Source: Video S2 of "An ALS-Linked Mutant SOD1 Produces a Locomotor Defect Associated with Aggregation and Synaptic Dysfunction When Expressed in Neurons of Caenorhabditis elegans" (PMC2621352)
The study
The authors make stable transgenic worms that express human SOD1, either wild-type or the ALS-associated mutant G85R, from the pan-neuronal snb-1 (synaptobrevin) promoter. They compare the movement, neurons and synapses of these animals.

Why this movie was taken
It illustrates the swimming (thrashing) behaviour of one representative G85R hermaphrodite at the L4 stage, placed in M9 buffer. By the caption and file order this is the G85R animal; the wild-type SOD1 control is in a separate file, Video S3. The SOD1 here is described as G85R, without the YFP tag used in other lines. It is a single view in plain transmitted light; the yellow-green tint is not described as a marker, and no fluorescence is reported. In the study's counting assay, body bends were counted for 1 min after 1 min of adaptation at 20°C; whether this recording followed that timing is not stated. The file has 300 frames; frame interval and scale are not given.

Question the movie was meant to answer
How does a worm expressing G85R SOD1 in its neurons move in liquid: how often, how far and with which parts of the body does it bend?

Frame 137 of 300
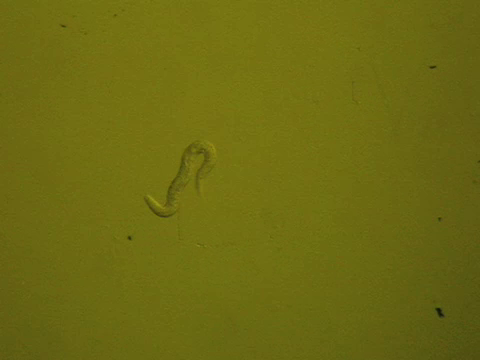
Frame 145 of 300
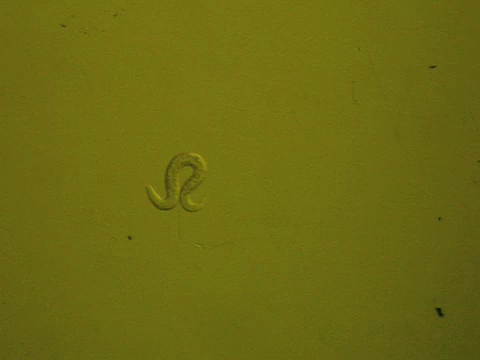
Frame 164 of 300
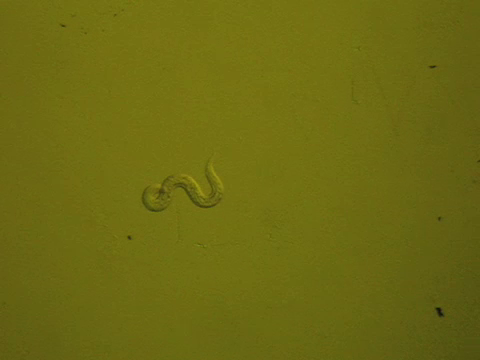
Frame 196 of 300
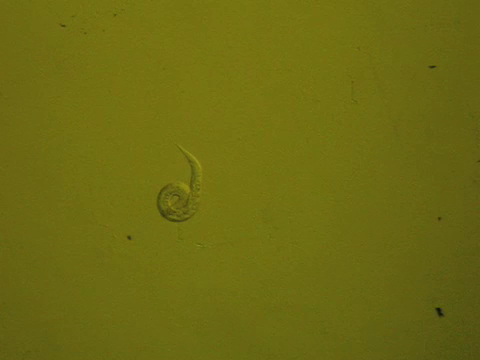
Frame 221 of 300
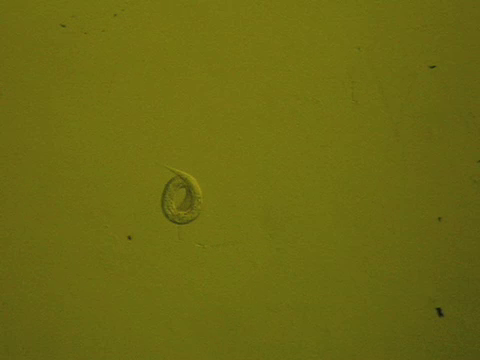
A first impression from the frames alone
Trapped bends disappear mid-body instead of leaving at an end (phase slips). Seen: three times a bend lying between two bends of the opposite side flattens and is lost. The middle bend goes between about frames 129 and 145, as the tail arch takes over. The midbody arch goes between 164 and 180, as the head coil and posterior bend join. The posterior bend goes between 261 and 272, as the tail bend joins the midbody arch. Inference: if the neck will not switch, incoming bends pile up and a cycle must be dropped. Which bend is lost may decide the outcome: losing the bend on the head's side lets backward alternation go on (129-145, 261-272), whereas losing the opposing arch gives a coil (164-180). The notes describe these events separately, not as one recurring process.

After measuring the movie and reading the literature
Some large body bends vanish mid-body in worm
In one poorly swimming worm carrying an ALS-linked protein, two large body bends were squeezed out mid-body by a bend advancing from the tail and two more were eaten away by a spreading head coil; one control worm also lost bends mid-body, but smaller ones and only by bends advancing from the head.

Two limits come first. Bends also disappear inside the body of the wild-type SOD1 swimmer: 20 losses of at least 30 degrees against 57 midbody sign changes. So the loss itself is not a mutant trait. And there is one swimmer per genotype, with no neural recording, so cause is untested.

The first reader's observation holds. In 3 of 3 named events a bend trapped between two opposite ones shrinks inside the body of the G85R worm, and I found a fourth at frames 28-56. The edges of the bend are tracked to closure in two. In frames 125-139 a 140-degree bend shrinks to nothing; in frames 256-272 a 192-degree bend does so. In the other two, the fit leaves a remainder and closure is by eye. Tracking event 1 from a single hand-placed posture, from either side, gives the same closing frame; a sparser two-posture run fitted badly.

The four events are not one process. In events 1 and 3 the rear edge of the trapped bend moves headward, by 0.39 and 0.29 of body length: a tail-born wave arrives while the neck stays bent to one image side (116 of 116 tracked frames in the three stretches; frames 190-245 untracked, and the very tip of the head does switch). In event 2 and at 28-56 the front edge moves tailward as the head coil spreads. In the wild type, 20 of 20 losses have a tailward-moving front edge and none is dominated by a headward rear edge; their peaks are 31-121 degrees, against 170 and 230 in events 1 and 3. But the wild-type worm's tail hardly moves and it shows no backward swimming to compare, so a normal reversal in liquid might give the same picture.

The idea that the bend lost decides whether a coil follows fails: head curling comes before the loss in 2 of 2 coil events, and event 3 is followed by a head loop.

The paper plots thrash rates and crawling, and reports aldicarb resistance; the passages and figures I opened do not describe lost bends. The nearest paper opened shows head and tail bends antagonising, and backward waves stalled by the head, in worms with ablated neurons. Coils spreading from the head are also known. What is left as new is small: two large bends deleted by a headward front in one G85R swimmer. That opposed head and body drives cause it is my inference (about 0.4).

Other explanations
1) One shared process, 'the neck will not switch so a cycle must be dropped' (first reader): for, neck sign constant in all tracked frames and events 1 and 3 fit; against, in 2 of 4 events the front comes from the head. As account of all events 0.2; for events 1 and 3 it is nearly geometry and agrees with A.
2) The bend lost decides whether a coil follows: for, 2 of 2 head-side arch losses go with coils; against, head curling precedes the loss in 2 of 2, and event 3 is followed by a self-overlapping head loop at 272-282. 0.1.
3) Ordinary fading of head-born bends as in the WT movie: explains 20 of 20 WT losses and may be the mild form of kind B; does not explain the headward rear edges of events 1 and 3 (0 of 20 WT). 0.1 for those two, about 0.3 for kind B.
4) Normal reversal followed by omega/delta-type turn in liquid, not a defect: for, published reversal then head-to-tail coil; against, no measured WT reversal in S3 to compare. Not excluded, about 0.3.
5) Roll or focus: 0.05. 6) Tracking artefact: <0.03 for events 1 and 3.

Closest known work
Nearest: PMC5780044 (opened, passages): without premotor interneurons, head and tail bends antagonise ('kink'); without premotor interneurons and B-type motor neurons, backward waves are periodically stalled by exaggerated head oscillation. Same: tail-born waves opposed by the head. Differs: crawling, ablated animals; no bend-by-bend deletion in the passages read. Left as new: only the kinematic description of two bends deleted mid-body by a headward front in one G85R SOD1 swimmer.
PMC5780042 (opened, passages): head and tail can undulate at two frequencies; dropped cycles are my inference from that. Forward, induced.
PMC5030097 (opened, passages): coil = body wave plus head-curvature pulse moving head to tail; close to kind B.
PMC4102393 (opened, passages): swim scores for reverse swimming, curling and attenuation; no interior loss.
PMC7986531 (opened, passages): GABA-transmission mutants undulate more slowly in crawling and swimming, and shrink; no bend deletion in passages read.
PMC3308959 (opened, passages): G85R swim speed only.
PMC3391229: abstract only.

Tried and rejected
Edge-only segmentation replaced by local-contrast masks. Single-start tracking of event 1 lost the tail, replaced by anchored fits, then checked with single anchors; the two-anchor run was poor. Interior loss as a mutant-specific sign: rejected, 20 in WT. My earlier wording 'most strokes' in WT: wrong, about one in three. My earlier statement that event 1's front edge moved tailward: wrong, it moved headward. 'Bend lost predicts a coil': rejected on timing. The WT tail hardly moves and that worm shows no headward fronts, so S3 is a weak control for backward swimming. No frame rate is given, so no rates in time. S1 too coarse.

